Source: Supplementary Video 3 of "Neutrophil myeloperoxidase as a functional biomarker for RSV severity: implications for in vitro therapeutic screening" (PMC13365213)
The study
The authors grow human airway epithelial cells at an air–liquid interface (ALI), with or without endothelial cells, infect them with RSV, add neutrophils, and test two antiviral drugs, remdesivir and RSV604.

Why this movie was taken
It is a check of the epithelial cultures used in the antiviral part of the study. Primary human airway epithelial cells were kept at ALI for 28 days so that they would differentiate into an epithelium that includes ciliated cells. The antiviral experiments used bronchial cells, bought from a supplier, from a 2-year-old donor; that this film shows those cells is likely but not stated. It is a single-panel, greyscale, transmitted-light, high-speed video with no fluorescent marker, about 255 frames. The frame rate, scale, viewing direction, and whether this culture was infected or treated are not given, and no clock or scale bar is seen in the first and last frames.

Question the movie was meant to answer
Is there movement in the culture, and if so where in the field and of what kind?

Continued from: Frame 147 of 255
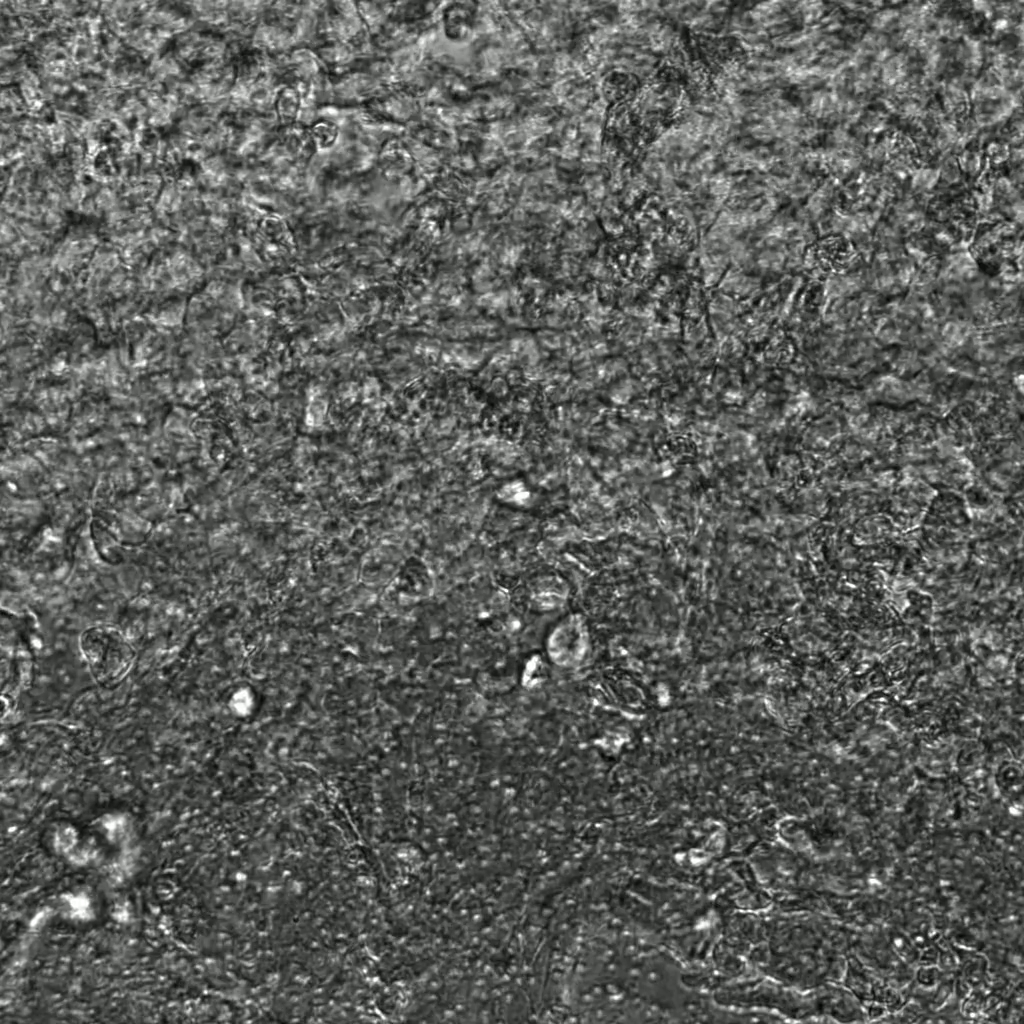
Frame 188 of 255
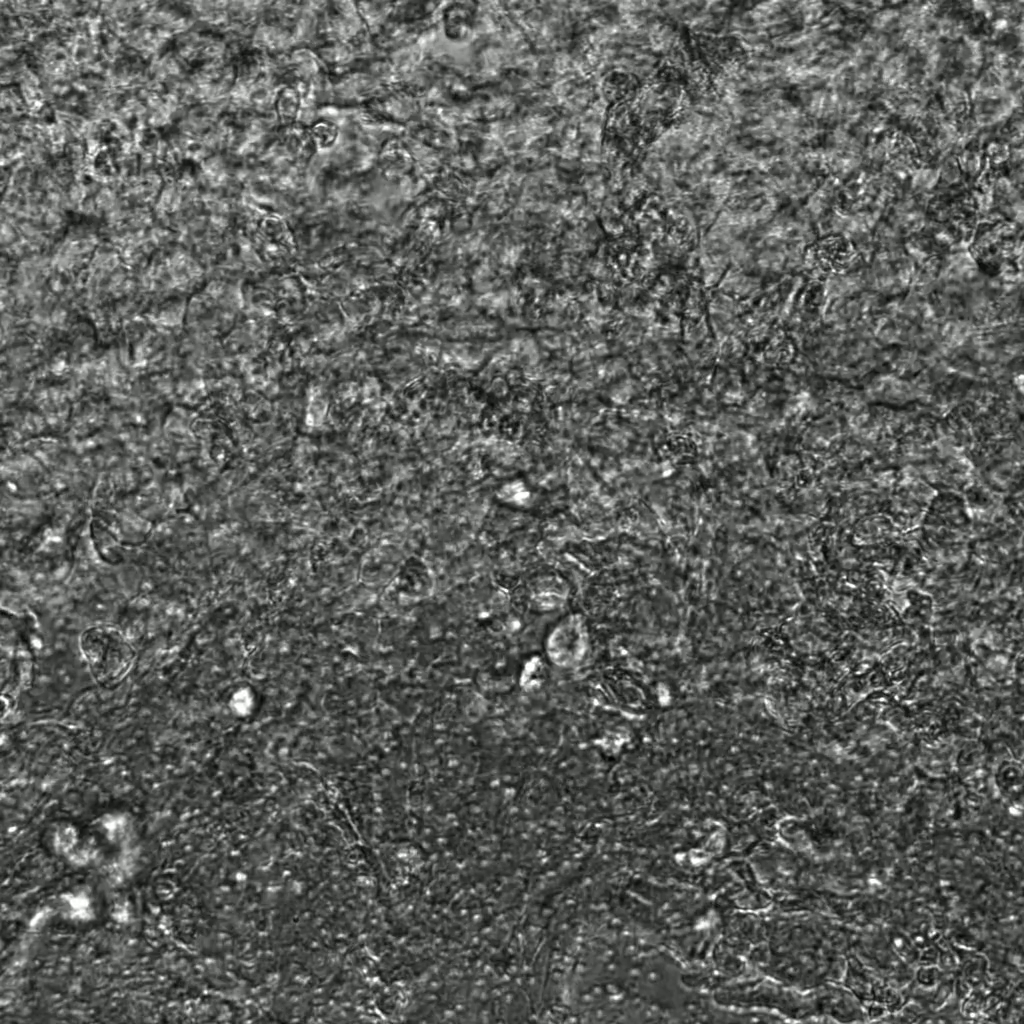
The ciliated patches keep the same rate, adding a little over two cycles, and the tethered bodies make the rhythm easy to see. The body by the folded outlines swings between full and compact outlines about every sixteen frames, and its return to the same point shows that it is held. The box-like body in the rougher layer rocks too, at a slightly slower pace near nineteen frames per cycle, as does the patch around it. Two bodies with their own rates argue for separate groups of ciliated cells and against stage vibration.

Cells stay anchored: the teardrop-shaped cell, the folded outlines and the dots of the smoother region match frame 147. Beating here stirs material more than it carries it.

The exception is still the body near the edge, which creeps further and is now displaced by a little over a quarter of its width, with its neighbours in place. That slow shift is not part of the beat, since it does not return. It could reflect weak local flow, a slipping tether or movement of the surface beneath it. Infection and drug effects are not reported by this film.

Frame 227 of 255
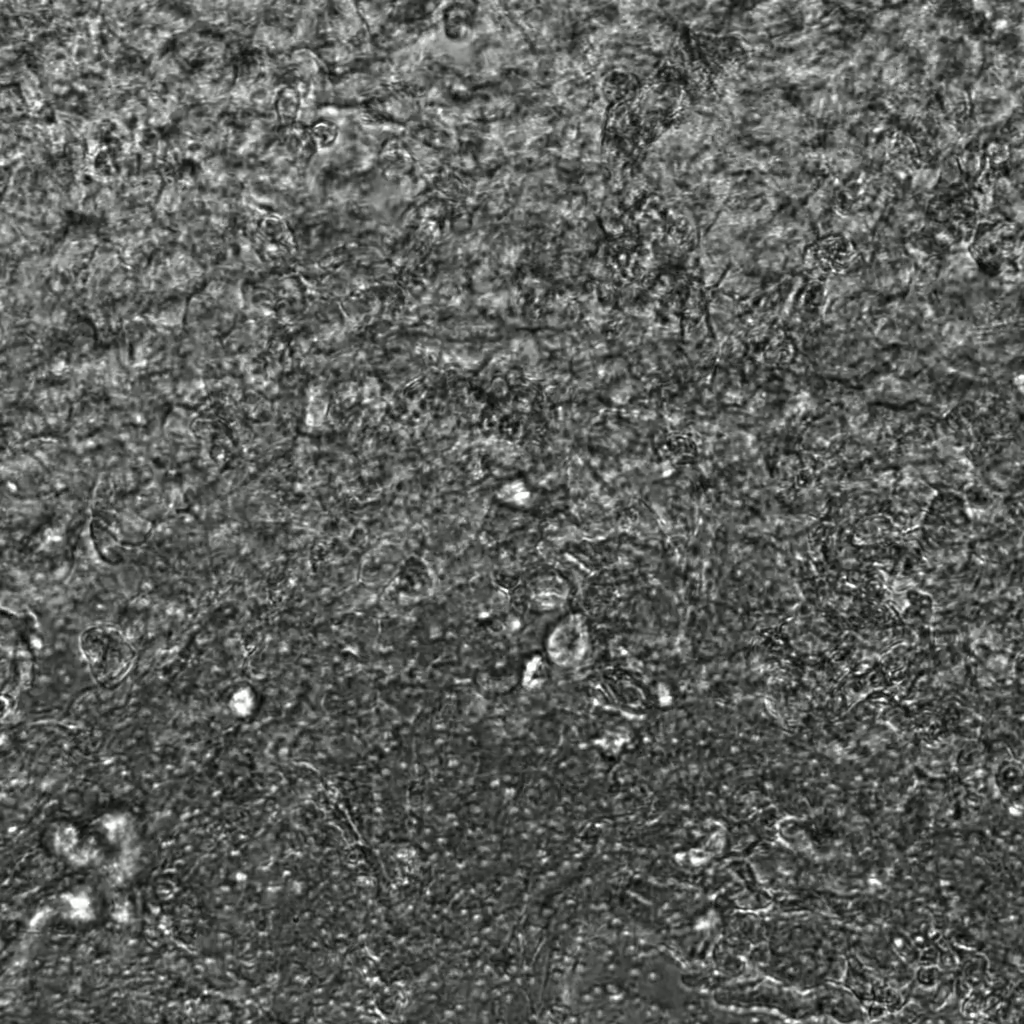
The ciliated patches beat on through about two further cycles at an unchanged rate and strength, so dynein in these cells is not tiring within the recording. The body by the folded outlines again alternates between full and compact outlines every fifteen or sixteen frames. Its compact phase is one end of a regular swing, not a lasting change. The narrow body beside the teardrop-shaped cell rocks and leans without leaving its spot.

The bodies rock at about the rates of the beating patches next to them, which supports ciliary stirring over focus change: a focus shift would alter all of them together, and the still epithelium between patches shows no such change. The link remains an inference, because individual cilia are not resolved.

The body near the edge of the field now makes little further net progress, only wobbling, so its creep is intermittent. Most bodies are going nowhere. Local stirring without general clearance is therefore what this stretch shows, though bodies held in mucus are poor tracers of fluid flow above the cells.

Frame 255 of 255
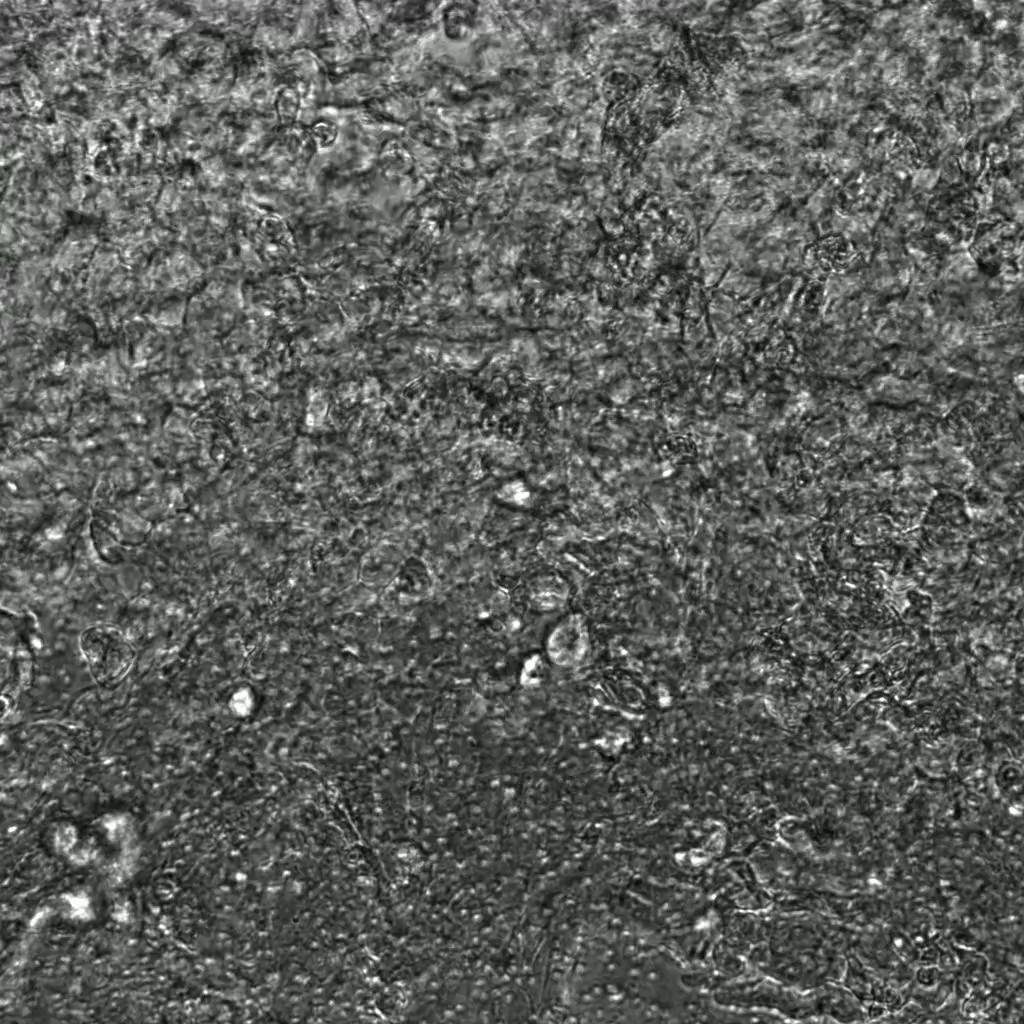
The epithelium ends the film with its ciliated patches still beating and its cells still anchored. The body by the folded outlines completes further swings at about sixteen frames each, and the narrow body beside the teardrop-shaped cell rocks and leans without leaving its place. Rhythm, confinement to patches and steady rate together make beating cilia by far the likeliest cause.

The body near the edge moves again in the last few frames before frame 250, with a visible rearrangement of the material just beside it, and stands about a third of its own width from where it began. It is the clearest one-way movement, probably a fragment or mucus slipping over the surface. The sharpening of the whole image at frame 251 is a refresh of the compressed video, not a change in the cells.

This culture therefore shows ciliary activity, spread over many patches in both the rough and the dotted regions, but no general transport of the bodies on it. Beats per second cannot be stated without the frame rate, and infection or treatment is not reported.

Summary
In a mature airway epithelium, ciliated cells use dynein to bend their cilia, and coordinated strokes move mucus across cells held in place by junctions. Over 255 frames (time scale unknown), this epithelium stayed anchored while many scattered patches of it beat. Together they cover about a fifth of the field, and each returns to a similar texture about every eighteen frames; most take sixteen to nineteen. The rate and strength are the same early, midway and late.

Loose or tethered bodies rock at about the rates of the patches beside them. The body by the folded outlines is the clearest: it swings strongly at first, weakens from about frame 30, then from about frame 115 swings regularly over a quarter of its own length until the end. The teardrop-shaped cell and the folds stay in place. One body near the edge of the field, beside a cell with a curved dark border, creeps one way, ending about a third of its width from where it began.

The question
The movie answers it: yes, there is movement, and most of it is rhythmic, local and reversible. It lies in several dozen patches across both the rough and the dotted regions, separated by quiet epithelium (compare frames 1, 9 and 17, or any frame with those eight and seventeen later). Its rhythm, its confinement to patches and its differing local rates make ciliary beating by far the likeliest cause, although single cilia are not resolved. Whole-field flicker, drift and vibration do not explain it.

A second kind of movement is the slow one-way creep of the edge body, already under way in the first half, with abrupt changes near frames 131 and 248. No general transport of bodies is seen. Video compression suppresses faint change, so a fifth is probably a lower limit, and the quiet areas may hold weak or out-of-focus beating. Beats per second need the frame rate: about eleven at the 198 frames per second used in a related RSV study (PMC7406857), or nearly six at the 100 used in another ALI study (PMC13224156). The kymograph line crosses mostly quiet epithelium and the creeping body, so it shows little of the beating.

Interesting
Neighbouring areas share a beat rate more closely than distant ones, which often differ. The patches are probably separate groups of ciliated cells, too scattered to push mucus together. I am confident of the rates but less so of the consequence. Tracking added beads, before and after washing off mucus, would show whether the stirring produces flow.

The body by the folds loses and regains its swing while nearby cilia keep beating. Its mucus tether or its contact with the cilia may have changed. My confidence in the change is high and in its cause low. Mucin staining and a side view would help.

The rough and dotted regions both contain beating patches, except that little beating is found along the far margin of the dotted region. The two textures are therefore not simply ciliated and unciliated epithelium; they could be different focal depths with support pores showing through. A focus series with acetylated tubulin staining would test this, and would matter because RSV infects mainly ciliated cells.

